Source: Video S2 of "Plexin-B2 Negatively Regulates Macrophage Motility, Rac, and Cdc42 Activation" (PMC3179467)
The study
The authors compare immune cells from mice whose blood system was rebuilt with wild-type or Plexin-B2-deficient (Plxnb2 −/−) fetal liver cells. In macrophages grown from bone marrow they test, among other functions, cell movement, with or without the cytokine M-CSF.

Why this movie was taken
It is the wild-type, M-CSF-treated condition of a four-movie set (wild type or Plxnb2 −/−, each sham- or M-CSF-treated). Cells were plated sparsely on a glass-bottom dish in complete medium, rested overnight, then given 50 ng/ml M-CSF. The label in the frames reads "WTwithCSF" and "BMMac" (bone marrow macrophages). Single panel, 20× objective, unlabelled cells in greyscale; the printed filter "Ph" presumably means phase contrast. There is no fluorescent marker. One frame every 5 min, 31 frames, printed clock 0 h to 2 h 30 min. Scale bar 10 µm. In the study, cells were tracked by hand to score velocity.

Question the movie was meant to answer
How, and how much, do individual wild-type macrophages move on glass over 2.5 h in the presence of M-CSF?

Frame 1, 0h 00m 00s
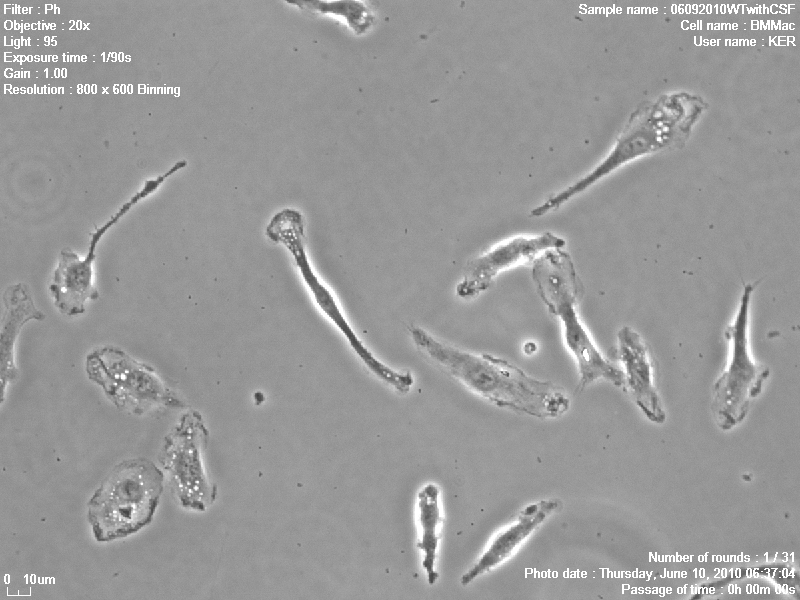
These are wild-type macrophages grown from bone marrow, adhering sparsely to glass in complete medium (so presumably on adsorbed serum proteins) with room to crawl on their own. In macrophages generally, M-CSF binds CSF1R and signals through PI3K and Rac to drive ruffles, lamellipodia and adhesion, while Rho triggers actomyosin retraction of the rear [PMC5483887]. Plexin-B2, a semaphorin receptor, can feed into Rho- and Ras-family GTPases, and this wild-type movie is one reference for cells lacking it. Because M-CSF was added to the whole dish, the expected response is faster or more persistent wandering rather than directed chemotaxis.

Most cells are already elongated. Several pair a broad, thin lamella with a narrow tail, as in the upper-right cell and the tadpole-shaped cell at left, suggesting separate protrusive and contractile ends. The long central cell is stretched between a small fan and a distant attached tip, while the lower-left cells are more spread and oval. Dark, folded margins are probably ruffles, and the bright vesicles may be macropinosomes or other vacuoles. Some neighbours touch, which could affect their paths. M-CSF did not create these shapes: the wild-type sham movie ends 27 min earlier on evidently the same cells, already polarized. A single frame shows polarity but not direction or speed.

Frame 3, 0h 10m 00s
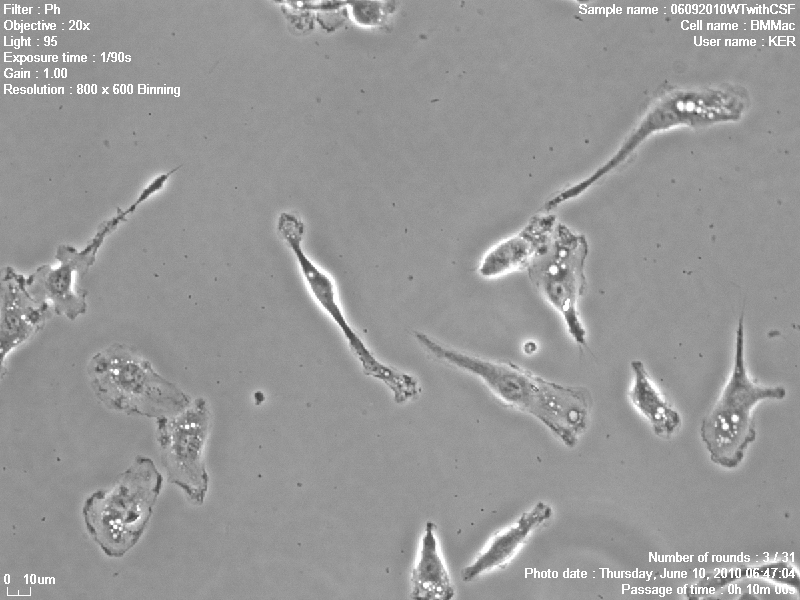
The macrophages are crawling, with front extension and rear release not always in step. The upper-right cell pushes its lamella forward by nearly 20 µm while its tail follows by only 6–7 µm, so the cell stretches. Actin assembly at its front is probably outpacing rear contraction and detachment. The cell that bridged two neighbours shows rear release: within five minutes its narrow end leaves one partner, and its nucleus is drawn about 20 µm toward its broad end over the ten minutes, trailing fine retraction fibres where adhesions probably lingered.

Polarity is also being renegotiated. In the long central cell the upper fan shrinks as the opposite tip widens and ruffles, with little movement of the cell body, so that distant tip is not just a passive anchor. The far-right cell grows a side arm while its main front advances by about 17 µm.

Larger bright vesicles now sit behind several ruffling fronts, consistent with macropinosomes fusing or swelling, though their uptake is not resolved. None of this can be credited to M-CSF from this movie alone.

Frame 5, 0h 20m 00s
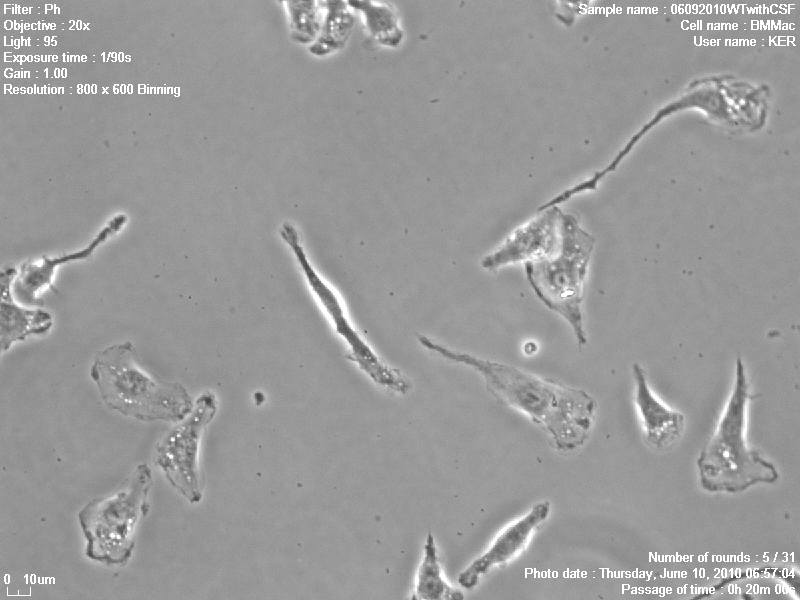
The macrophages are now bringing up their rears, the half of the crawling cycle that lagged before. The left tadpole-shaped cell draws its tail tip in by about 30 µm over ten minutes while its body shifts the same way, and the tip rounds into a knob, as expected if myosin II contraction is pulling a freshly detached end. The far-right cell pulls in its tail by nearly 20 µm and withdraws its side arm to a fine fibre, yet at 20 min a new lobe pushes out from one corner of its broad front, so competing protrusions have not yet given way to one lamella. The small cell beside it goes from compact to a fan with a tail.

The upper-right cell is the exception: its front widens and advances about 10 µm, but its tail tip stays put and thins. The long central cell slightly shortens at both ends, so its lower tip has not won.

Large vesicles shrink or disappear in several cells, consistent with macropinosomes losing fluid, although focus could contribute.

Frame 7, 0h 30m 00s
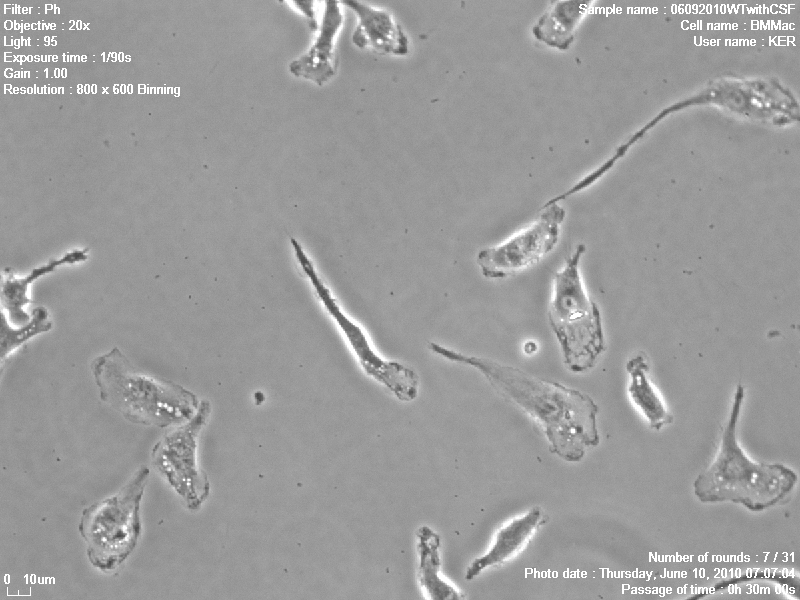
Several macrophages are reversing or re-choosing their front. The clearest is the cell overlapping a neighbour beneath the upper-right cell's tail. Its tapered free end first spreads into a ruffling lamella, then its broad end leaves the neighbour and narrows to a tail, while the body moves about 10 µm. Actin activity has probably shifted to the free end, with contraction at the old front. Loss of contact could reflect contact inhibition, but spontaneous repolarization fits too.

The long central cell repolarizes in the same way: its upper end narrows and pulls in, its lower end broadens, and its body slides almost 20 µm toward the lower end. The small cell beside the far-right one loses its fan and ruffles at its former tail, so that polarity was short-lived.

The far-right cell hauls its tail in by about 13 µm while the newer corner lobe of its front enlarges and gathers the vesicles, so the cell is turning. The upper-right cell still advances from a fixed tail tip, while the lower-left cells barely travel, so motility differs widely between cells.

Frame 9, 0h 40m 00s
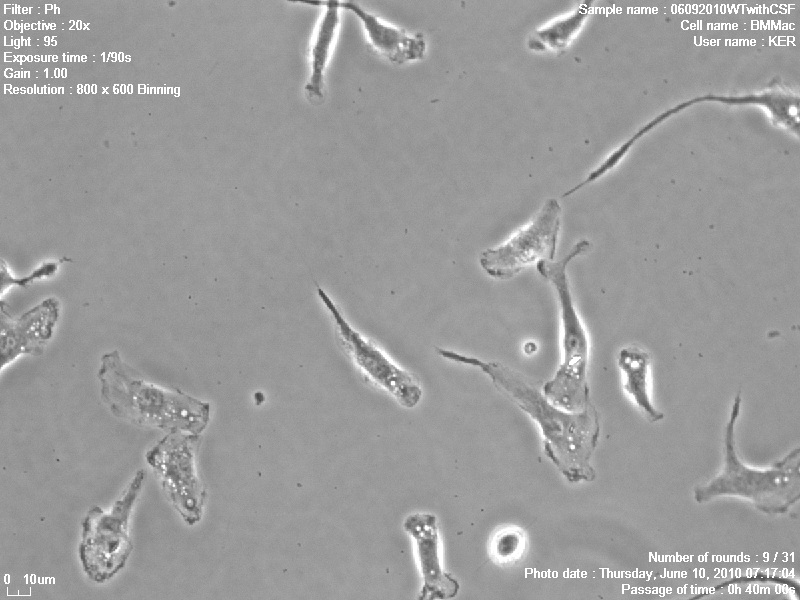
One macrophage abandons spreading altogether: the spindle-shaped cell at the lower edge of the group draws in both ends within five minutes, then becomes a compact, strongly phase-bright sphere. Cortical contraction and loss of adhesion probably drive this. Entry into mitosis is plausible, since M-CSF is mitogenic for macrophages, but without visible chromosomes or a cleavage furrow, simple detachment or injury remains possible.

The cell that had reversed keeps its new front, advancing it nearly 20 µm onto the large fan-shaped neighbour. Its lamella does not collapse on contact, while its rear stays back and sends a small lobe to its former neighbour. This weakens contact inhibition as the explanation for its earlier turn. The fan-shaped cell narrows and pushes its front away from the overlap.

The long central cell draws its tail in by almost 25 µm and its body forward by about 14 µm with little gain at the front, so rear contraction is moving the body up to a stalled leading edge. The upper-right cell's tail tip finally slips about 10 µm, then holds again, suggesting stepwise adhesion release.

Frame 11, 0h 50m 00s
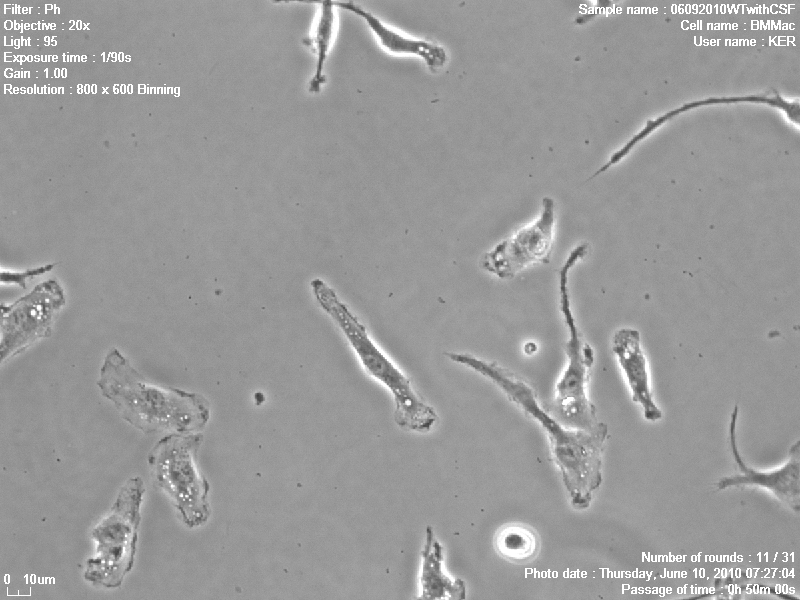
The macrophages keep swapping fronts and rears, which limits net travel. The long central cell shows it best: its thin tail blunts and re-spreads while its lower end first narrows, then fans out and advances about 12 µm. Two ruffling ends, both probably actin-rich, now stretch it. The lower-left cell also broadens at its former tail, whereas the cell beside the rounded one collapses its blunt end to a point.

The overlapping cell instead persists. Its vesicle-laden body moves about 18 µm toward its front, its side lobe lets go of the former neighbour, and its anchored rear is drawn into a strand. Its leading edge stalls in the second half. The fan-shaped partner pinches to a stalk at the overlap and advances about 10 µm; crowding or its own rear contraction could explain this.

The upper-right tail now slides about 13 µm, a real release. The sphere stays perfectly round until 45 min and becomes slightly oval by 50 min, as an anaphase cell would, but it has no furrow, so mitosis stays unresolved.

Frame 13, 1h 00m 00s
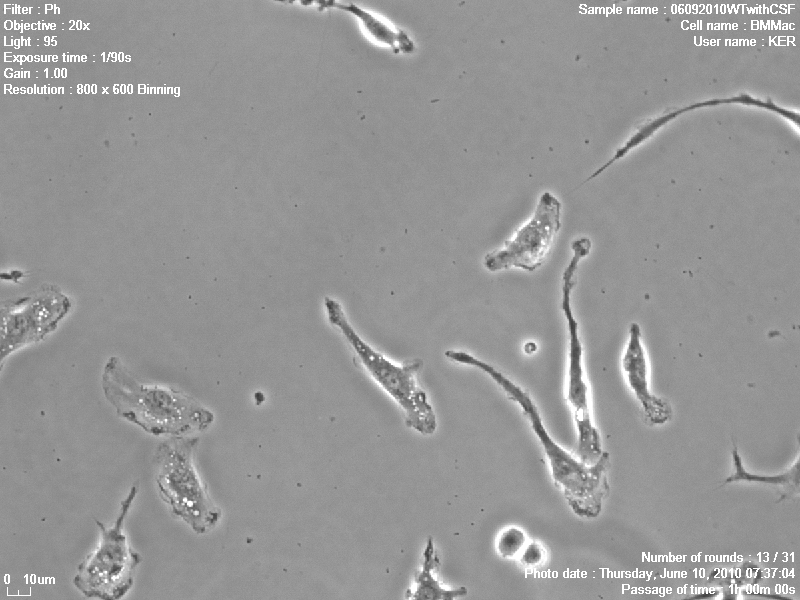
The rounded macrophage was in mitosis, which rules out the detachment or injury I had left open. A cleavage furrow splits it by 55 min, and by 1 h two round daughters sit side by side. RhoA-driven actomyosin ring contraction probably makes the cut; final abscission cannot be seen. M-CSF cannot readily be credited, since quiescent macrophages generally need many hours after stimulation to reach division.

Elsewhere, polarity flips within minutes. The small cell to the right of the overlapping pair fans at its upper end, then within five minutes draws that end into a tail and ruffles at the opposite one. The long central cell and the lower-left cell convert their re-spread ends back into tails, so those second fronts were short-lived.

The overlapping cell pushes its front about 15 µm into its partner's notched rear edge, while its tail tip holds. It narrows along the flank, leaving fine fibres toward the partner, probably retraction fibres at lingering adhesions.

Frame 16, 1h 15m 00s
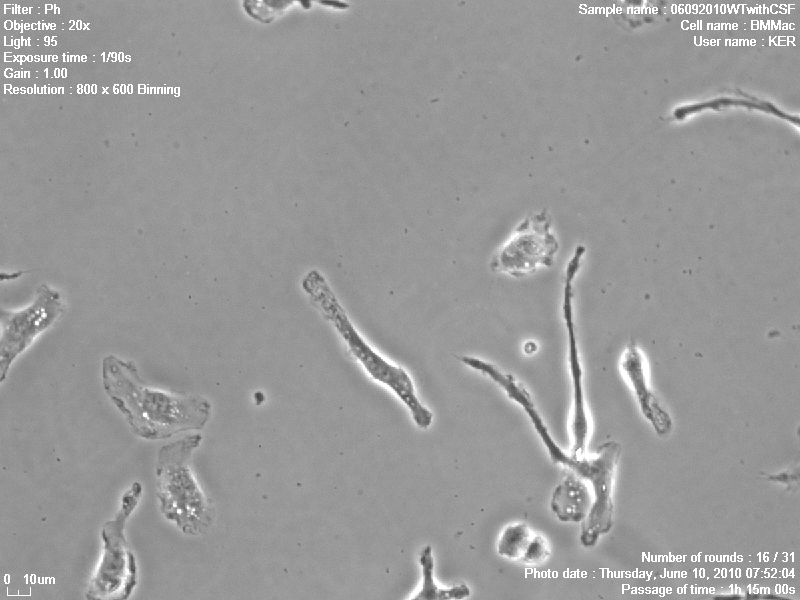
The overlapping macrophage apparently squeezes its front past its partner. After stalling at the partner's notched edge until 1h05, a vesicle-filled lobe emerges beyond the partner's stalk by 1h10 and rounds out about 25 µm ahead by 1h15, while its tail tip holds. Rac-driven protrusion probably continues across the contact, whether over or under the partner. However, phase contrast cannot exclude the lobe being a branch of the partner, whose own lamella narrows and shifts aside.

Rear release dominates in the upper-right cell. The thick end of its tail retracts about 30 µm, most of it in the last ten minutes, and blunts into a knob as the fine fibre that tethered it far behind is lost, as expected when the last adhesions fail under myosin tension. In other macrophages, loss of RhoA and RhoB severely impairs tail retraction [PMC4848558].

The long central cell flips again: its upper end broadens and extends about 15 µm while its former front tapers. The small cell beside the pair also swaps ends twice. The daughters stay rounded and together, so they have not yet respread.

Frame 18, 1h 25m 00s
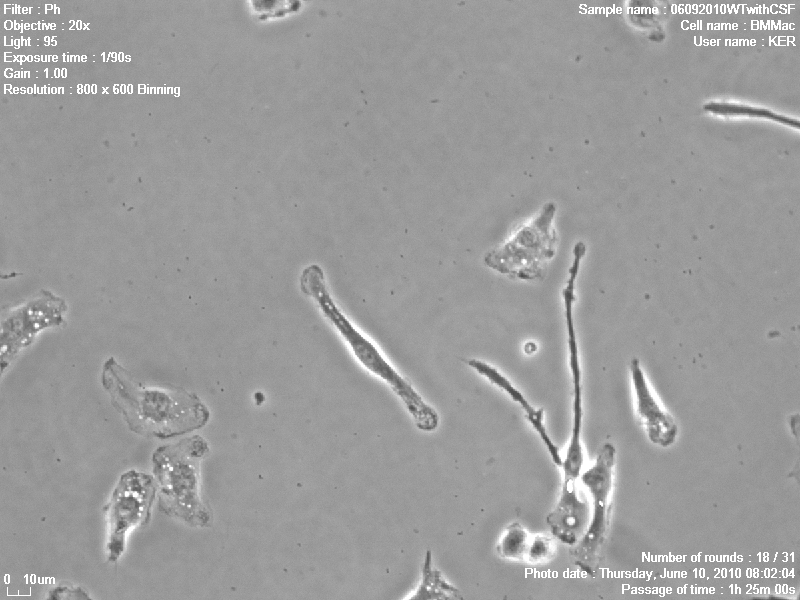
The lower-left macrophage completes a fast reversal. Within the first five minutes its knobbed tail tip broadens into the leading end and the body moves about 25 µm toward it, while the former front narrows to a tail. It then stalls beside its neighbour as bright vesicles enlarge around the nucleus, plausibly macropinosomes. Contraction of the old front probably drove the body along an anchored tail.

In the crossing pair, the lobe now runs continuously from the body with the long upper tail, supporting passage across the partner rather than a partner branch. The body advances about 15 µm and the lobe about 10 µm while the tail tip holds. The partner's lower lamella extends by a similar amount; its thin strand no longer visibly joins that lamella, but a link could be hidden at the crossing.

The long central cell re-spreads its lower end while its body slips a few micrometres back toward the upper one, so two fronts again nearly stalemate. The small cell beside the pair settles on a lower front and tapered tail, while the upper-right tail slides another 11 µm. The daughters remain rounded.

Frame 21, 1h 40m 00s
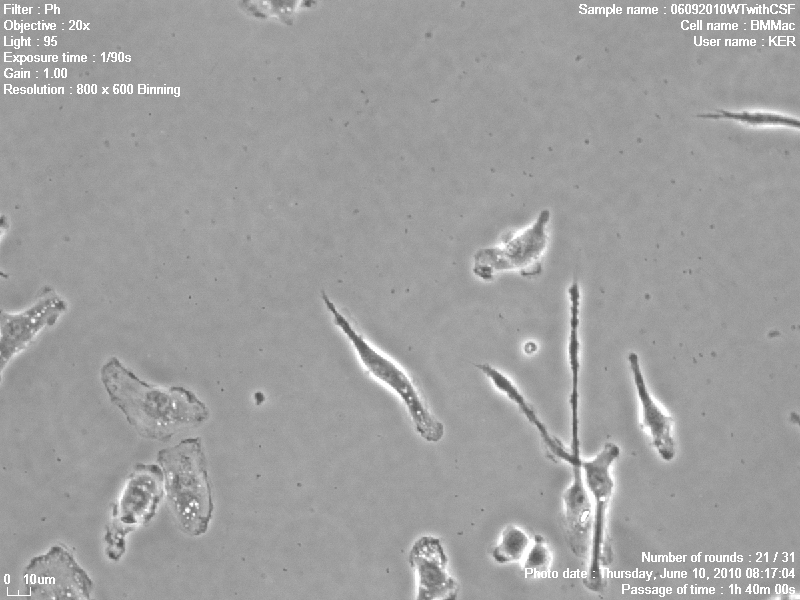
The overlapping macrophage completes a crawl cycle. Its cell body moves about 15 µm past the partner's crossing strand, with little gain at the front. Its knobbed tail tip holds until 1h35, then retracts about 16 µm by 1h40, leaving a faint fibre. Myosin tension on a few lasting adhesions would produce this delayed slip.

The partner's thin strand now runs visibly across that tail into its body, so the link I suspected was hidden does exist. The partner's body gathers at the junction, while much of its lower lamella collapses into a straight process with a small terminal fan. This suggests it is stretched between opposing adhesions.

The long central cell's stalemate breaks: its upper fan narrows to a tail and withdraws about 13 µm, while its lower end advances only about 6 µm. At the lower edge, an entering cell converts its pointed tip into a broad, ruffled front. The daughters become slightly angular but have not clearly respread.

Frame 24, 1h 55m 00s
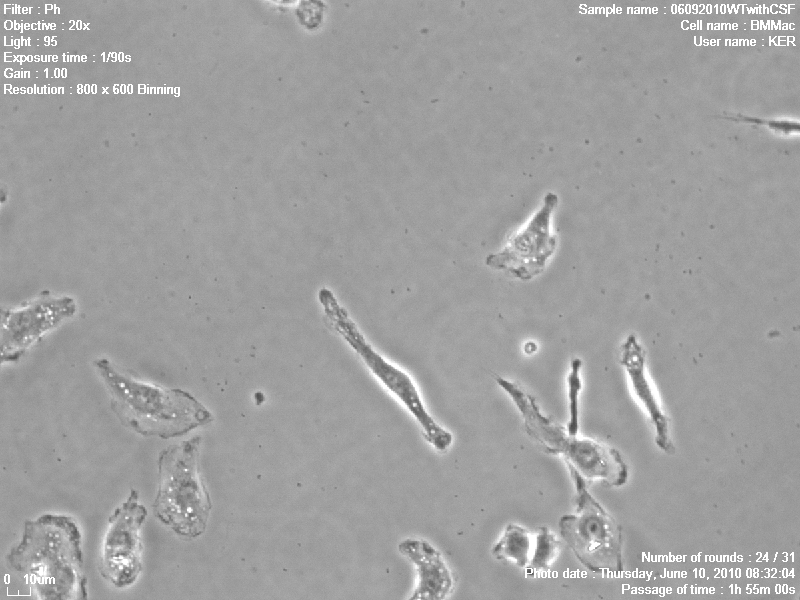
The tug-of-war in the crossing pair is resolving as both macrophages let go of an end. The partner's long lower process still holds at 1h45 but is gone by 1h50, replaced by a short ruffled lamella beside its body. Its upper strand widens into a ruffling sheet, suggesting that lost adhesions released the stretch and let actin-driven spreading resume. The overlapping cell retracts its tail about 33 µm, more than half of it in the first five minutes, while its body advances about 13 µm. Stored myosin tension probably drives this fast-then-slow recoil.

Polarity stays unstable elsewhere. The small cell beside the pair turns its tail into a vesicle-laden front by 1h50, so its "settled" lower front did not last. The long central cell re-blunts its upper tip only in the last five minutes. One lower-left macrophage instead leaves its neighbour, its body travelling about 20 µm behind its lower front. The daughters become more angular, perhaps beginning to respread.

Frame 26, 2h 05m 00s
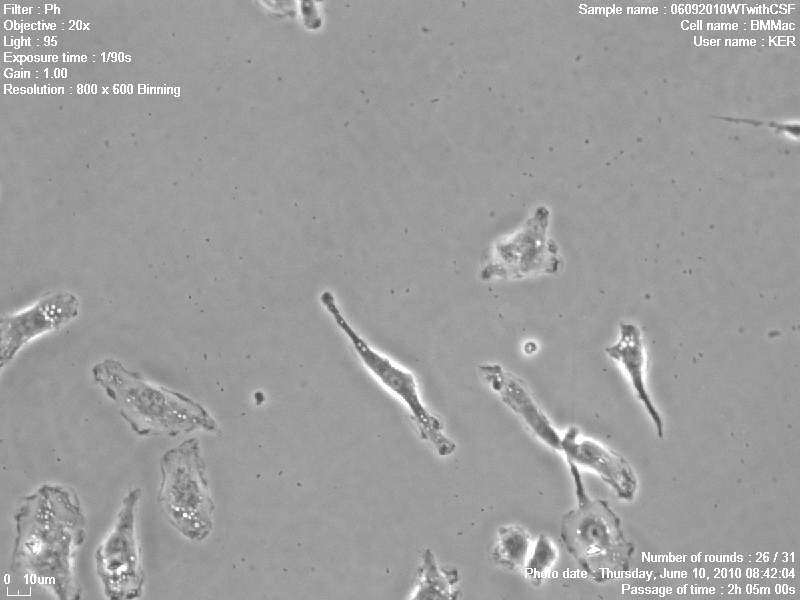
The overlapping macrophage nearly finishes clearing its rear: its tail tip retracts about 30 µm at a steady pace, leaving a small stub at the crossing. Its nucleus hardly moves while its front rounds into a broad ruffled sheet, so myosin-driven rear recovery is probably feeding spreading more than travel. The partner remains pinched at the crossing and extends both ends by about 8 µm, so the tug-of-war is resolving only for the overlapping cell.

Other cells re-choose their fronts. The lower-left cell with a knobbed upper tip ruffles there as its opposite end tapers. The long central cell thins its upper end by 2h00, then ruffles below, with little body movement. The small cell instead consolidates its vesicle-filled upper front and a thin tail, while the large bottom-left cell advances about 10 µm.

One daughter now has a ruffled, less phase-bright margin, supporting early respreading after mitosis.

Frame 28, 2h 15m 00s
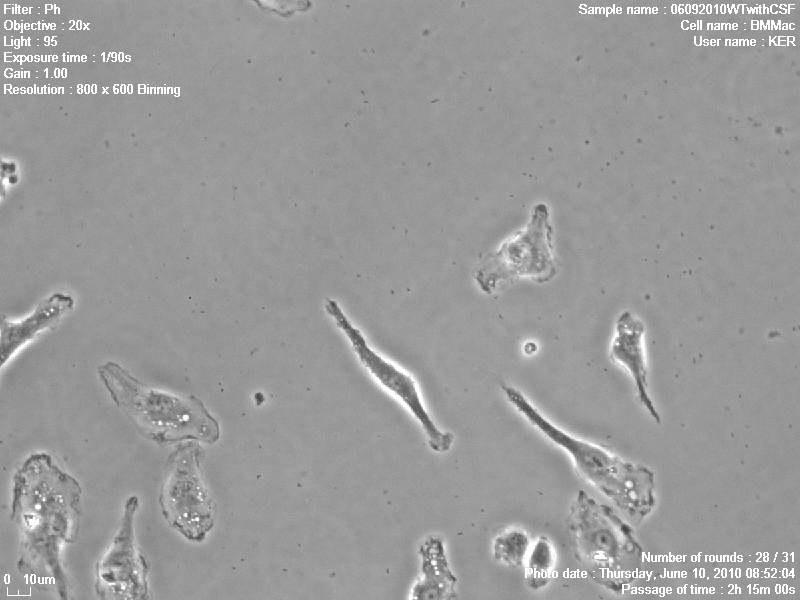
The two crossing macrophages finally disengage, and each recovers in its own way. The overlapping cell pulls its last tail off the crossing, by about 13 µm in each five-minute step. It absorbs the tail and ruffles along the edge facing its partner. Its nucleus barely moves, so this is again rear recovery rather than travel.

The freed partner loses its pinch and becomes clearly polarized. Its upper ruffling sheet collapses into a tail that shortens by about 13 µm, leaving fine fibres, while its opposite end widens into a vesicle-filled lamella that gains about 10 µm. Its nucleus advances only about 7 µm. Rac-driven spreading and myosin-driven tapering have probably separated to opposite ends.

The large bottom-left cell truly travels, its body and front moving about 11 µm as its rear tapers. The small cell creeps on behind its upper front. The cell with the knobbed tip re-broadens its lower end, so that reversal was brief. The daughters now differ: one stays compact with a ruffled rim, while the other narrows and pushes a small foot out of one end, a first sign of repolarizing.

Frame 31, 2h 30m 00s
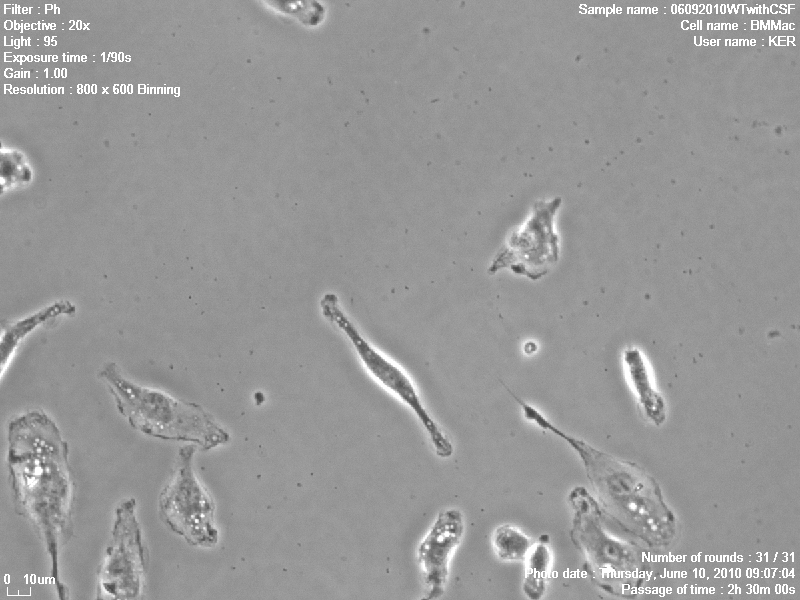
The freed partner now travels as a whole cell: its nucleus moves about 15 µm toward the vesicle-filled lamella, fastest in the first five minutes. Its front gains a similar distance, while its tail thins and its cytoplasm drains out, leaving a knob on a fine, still-attached fibre. Release from the crossing and myosin-driven rear contraction probably let the body catch up. The formerly overlapping cell narrows beside it into a ruffled lobe, which could be contact-driven or coincidental.

The bottom-left macrophage is the steadiest mover, its body and front advancing 15–18 µm as its rear draws into a thin tail. By contrast, the small cell loses its "consolidated" front: its upper end pulls in about 15 µm and its former tail ruffles, with a brief swap back at 2h25. The long central cell again pits two blunt ends against each other. One daughter has drawn out into a narrow two-ended cell nearly 30 µm long with a ruffling foot, while its sister stays compact beside it.

Overall, these macrophages protrude constantly but travel little unless one front persists; how much of that M-CSF causes cannot be read from this movie alone.

